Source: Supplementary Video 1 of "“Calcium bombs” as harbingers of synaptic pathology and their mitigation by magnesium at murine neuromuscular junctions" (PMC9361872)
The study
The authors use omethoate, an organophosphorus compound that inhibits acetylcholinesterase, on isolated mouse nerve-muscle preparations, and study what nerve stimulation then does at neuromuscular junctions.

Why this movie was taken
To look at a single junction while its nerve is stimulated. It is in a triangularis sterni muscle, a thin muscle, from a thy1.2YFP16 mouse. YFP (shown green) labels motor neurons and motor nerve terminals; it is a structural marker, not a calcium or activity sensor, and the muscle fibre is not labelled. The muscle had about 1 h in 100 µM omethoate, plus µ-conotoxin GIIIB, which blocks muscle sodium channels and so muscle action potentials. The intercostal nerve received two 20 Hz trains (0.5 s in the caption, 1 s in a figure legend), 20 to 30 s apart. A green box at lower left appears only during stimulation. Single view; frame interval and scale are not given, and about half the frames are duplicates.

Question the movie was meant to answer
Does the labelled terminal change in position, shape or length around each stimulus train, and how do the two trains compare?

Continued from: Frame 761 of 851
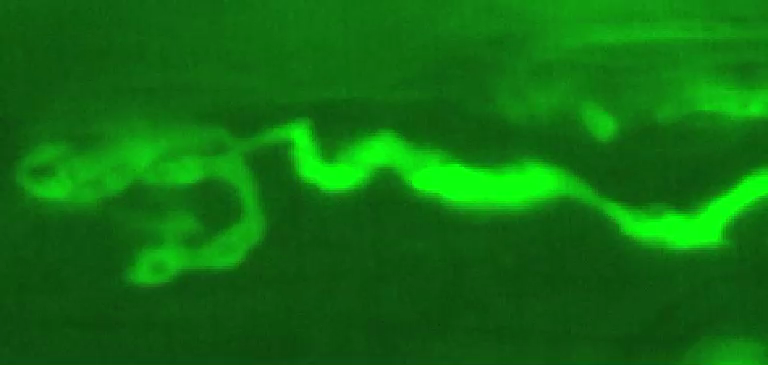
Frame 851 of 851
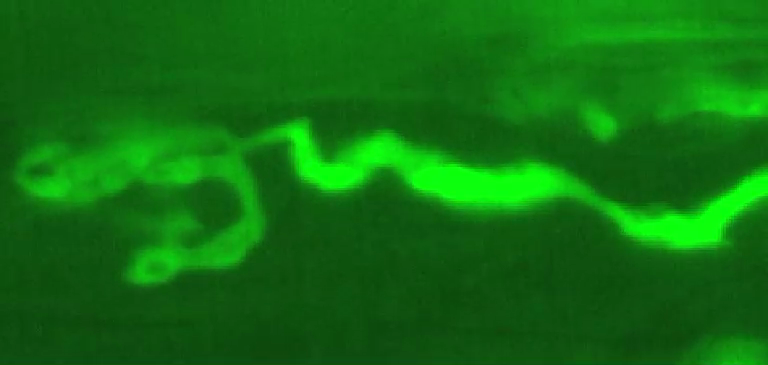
The muscle has essentially settled: the slow relaxation after the second train is spent, and the labelled axon and neighbouring profiles hold still. The cluster's tip and the curved arm's ring drift outward by about 1% of the cluster's length at most, mostly by frame 791, which is barely above flicker. Receptor activation at the endplate has therefore probably fallen too low to sustain force, with calcium back in stores.

Both trains thus moved the terminal in the same way and reversibly, as expected of a muscle contraction carrying an intact nerve ending; only the first left a long slow tail at the terminal. The cluster shortened by over a third in the first train but only about a seventh in the second, while the axon's course beyond the bends lost about half and then about a third. The second response was therefore reduced most at the terminal. Receptor desensitization or reduced release could explain this, but the second contraction began before full recovery and was partly blurred. YFP alone cannot confirm raised calcium or confinement to the endplate.

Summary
A YFP-filled motor axon supplies a terminal attached to an unlabelled muscle fibre. Omethoate should let released acetylcholine linger, while conotoxin should prevent muscle action potentials, so the moving terminal probably reports direct contraction of the muscle.

The junction was still until the first train began at frame 51. The muscle was shortening by frame 53, gathering terminal and axon together, mostly by frame 79. Shortening outlasted the marker (gone by frame 101) and held to about frame 143. Relaxation began near frame 147 and slowed into a tail at the terminal that still crept when the second train came.

The second train, from frame 601, shortened the terminal again until about frame 627. The muscle then re-lengthened abruptly during stimulation, and the cluster was back to its pre-train length before the marker ended (by frame 653); a small remainder along the axon went by about frame 707. Lingering acetylcholine, sustained receptor opening and raised calcium would explain this, but none was measured here. In other mouse muscle with acetylcholinesterase inhibited, contraction persists in conotoxin and calcium stays raised at the endplate (PMC9826304). Marker length and train spacing imply different clocks, so frame numbers are the safest times.

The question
The movie clearly shows that each train reversibly displaces, shortens and deforms the terminal. Between frames 1 and 109 the branch cluster loses over a third of its length and the curved arm's ring collapses. By frame 851 the branching pattern is restored and length nearly so. Terminal, axon and neighbouring profiles all end shifted the same way; they are still between trains and shift around each response, so this is repositioning of the muscle or preparation, not steady drift.

The second train repeats the pattern with about a seventh shortening of the cluster and ends sooner. It is already weaker at matched times after onset, and more so at the terminal than along the axon. Incomplete recovery, blur and a change of focal plane limit the explanation. Cause and confinement to the endplate remain unproven.

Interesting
First, the terminal recovers last. At frame 109 the axon span between its bends and the distant wide segment is about half its resting length; by frame 289 it has regained about nine-tenths, the cluster only about seven-tenths. Half the lost length returns by about frame 213 along the axon, but only between frames 305 and 393 at the terminal. In a Fluo-4 recording of foot muscle from the same study, calcium rises along the whole imaged stretch of two fibres, then falls first away from the endplates and lingers at them. The same sequence here would explain broad shortening followed by a local tail. Sure of the lag, moderately of its cause. Test with muscle calcium imaging and receptor block after the train.

Second, the muscle lets go suddenly during the second train, around frame 627, moving faster than it ever contracted. Receptor desensitization or failing release seems too slow; neighbouring fibres letting go, movement of the preparation, missing frames or a misplaced marker fit better. Low confidence. Test with endplate recordings, a continuous clock and varied train intervals.

Third, the axon absorbs the strain reversibly: its bends tighten, the first wide segment appears about a third shorter and the thin link, perhaps a node, swings steeply. Slack may protect conduction. Sure of folding; tilting in depth could explain the apparent shortening. Test with fast volumetric imaging, nodal labels and axonal recording.

